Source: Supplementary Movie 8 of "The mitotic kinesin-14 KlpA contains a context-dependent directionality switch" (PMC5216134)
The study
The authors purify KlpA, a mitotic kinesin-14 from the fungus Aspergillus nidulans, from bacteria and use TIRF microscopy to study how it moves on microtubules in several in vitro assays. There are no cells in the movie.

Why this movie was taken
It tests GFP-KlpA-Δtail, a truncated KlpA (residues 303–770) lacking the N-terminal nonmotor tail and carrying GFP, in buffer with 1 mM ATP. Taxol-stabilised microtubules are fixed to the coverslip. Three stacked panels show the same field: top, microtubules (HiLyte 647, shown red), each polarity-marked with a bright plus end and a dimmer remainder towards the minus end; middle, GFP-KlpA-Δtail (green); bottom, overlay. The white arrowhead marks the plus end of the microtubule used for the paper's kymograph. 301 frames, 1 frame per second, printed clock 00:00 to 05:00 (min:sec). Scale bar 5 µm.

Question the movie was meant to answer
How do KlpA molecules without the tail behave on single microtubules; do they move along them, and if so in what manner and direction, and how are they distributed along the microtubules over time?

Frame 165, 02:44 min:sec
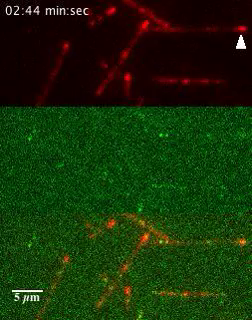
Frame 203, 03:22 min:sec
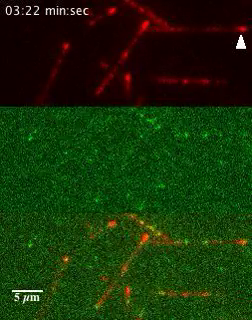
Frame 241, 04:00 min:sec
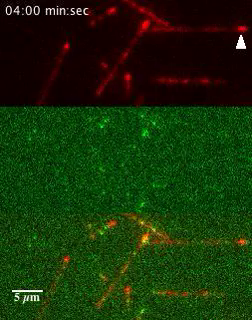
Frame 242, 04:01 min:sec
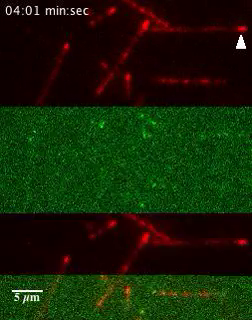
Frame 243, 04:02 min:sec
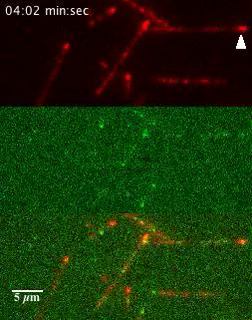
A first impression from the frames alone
A tailless kinesin-14 spot runs about 15 µm toward the minus end. Seen: one compact GFP-KlpA-Δtail spot keeps about 0.3 µm/s from 184 to 232 s with no clear reversal, past other spots that stay in place. Known: kinesin-14 dimers such as Ncd are generally nonprocessive, and tailless KlpA has been described as mostly diffusive on single microtubules (PMC11055046). The pace is close to the gliding speed reported for tailless KlpA. Inference: the heads keep minus-end directionality without the tail, and coupling of a few motors (or exchange within a group) supplies the persistence. If so, 'no tail' does not mean 'no directed movement'. It would mean that the tail changes direction and processivity in a way that depends on motor number.

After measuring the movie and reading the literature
Tailless motor spot runs toward minus end
A bright spot of a tail-less kinesin-14 really does travel about 14 µm steadily toward the microtubule's minus end, but the authors already show this track in their figure and call it a rare aggregate.

What could not be tested comes first: no bleaching steps, nucleotide controls or motor counts exist for this runner, so why it runs is inferred.

KlpA is a kinesin-14 that, with its tail, walks unusually toward the plus end of a single microtubule. Without the tail, single molecules mostly diffuse. The first reader saw one tailless spot run nearly the length of the arrowed microtubule toward the minus end, and suggested that a few coupled motors do this.

The run is real. One unbroken diagonal spans frames 185 to about 231, at about 320 nm/s over 14.2 µm. The score on this track is 43, against at most 8.3 on mirrored or shifted lines. The microtubule does not drift and the green signal is not saturated. Three of three clear runs in the field go minusward; no fast track goes plusward (0 of 5 from a linker with no speed prior).

The evidence that it is a clump is weaker than I first wrote. Free of crossings, the spot is about 2.0 times as bright as the typical track, 2.4 times early and 1.5 times late, and it does not slow as it dims. It is the brightest track early on. But 12 of 15 bright tracks do not run, and one of three runs is no brighter than typical. The paper's own bleaching counts range from one to four steps, so twofold brightness does not prove an aggregate. Its speed is near the construct's gliding speed, 287 nm/s. A small group of coupled motors remains most likely, about 70%; exchange within the group is untested.

The source paper already reports this. Fig. 3d marks this track with a white arrow as a rare aggregate. The text describes occasional brighter, presumably aggregated particles moving processively to the minus end, and the movie legend bases this on brightness. The paper says the same of full-length KlpA in Fig. 2b, and I saw such a runner in Movie 3. So minusward runs do not require loss of the tail. The paper also infers that the motor-neck core is inherently minus-end directed.

That multimers of nonprocessive kinesin-14s run processively is established: HSET-tubulin clusters and Ncd teams, and as few as two coupled motors. What I add is a speed, a rough brightness ratio, and the note that one run is not bright. The observation is confirmed, the interpretation is only partly supported, and the interest is low.

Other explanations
(1) Single dimer that runs on its own: about 15% for this spot. For: 1 of 3 runs has ordinary brightness; late brightness here is only 1.5x. Against: brightest track in the field early on; MSD of 40 molecules is diffusive. (2) Transient group held by the lattice, free tubulin or another contaminant rather than a protein aggregate: about 13%. For: brightness falls during the run; HSET clusters with tubulin. Against: HSET does so through its tail, absent here; nothing in the movie tests it. (3) Unconnected landings, drift or video artefact: <2%. Score 43 vs null maximum 8.3; no drift; other spots stay nearly in place.

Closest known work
Nearest: PMC5216134 (opened) - same movie, track, direction and aggregate explanation. Left as new: only a speed, a rough brightness ratio, and that one of the three runs is not bright. PMC6037785 (opened, passages): HSET dimers diffuse, multi-motor HSET-tubulin clusters about 3-4x brighter run processively; cites processive Ncd multimers; differs in motor and tail dependence. PMC5852081 (opened, passages): as few as two nonprocessive kinesin-14s can couple for minus-end runs; differs in motor. PMC11055046 (opened, part): theory treating tailless KlpA as diffusive; no runner in the parts read. Jonsson et al. 2015 Nature Plants seen only as a reference, not opened.

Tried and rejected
Drift, saturation and repeated frames; chance alignment by mirrored and shifted lines; plusward runs, 0 of 5 fast tracks. The null test in a check crashed and was redone in a check. A check's line scan clips at 40 and cannot rank bright tracks; its one fast plusward hit (532 nm/s, left microtubule, score 12.6) was not found by linking. The 3.2x brightness ratio of a check was withdrawn. A check's last line (125; 90 late) sampled a straight line up to about 3 px off the spot and so reads low; a check replaces it with measured positions, which favour bright pixels a little (smooth path gives 228; 170 late). Off-spot sums in a check are between -27 and 34.

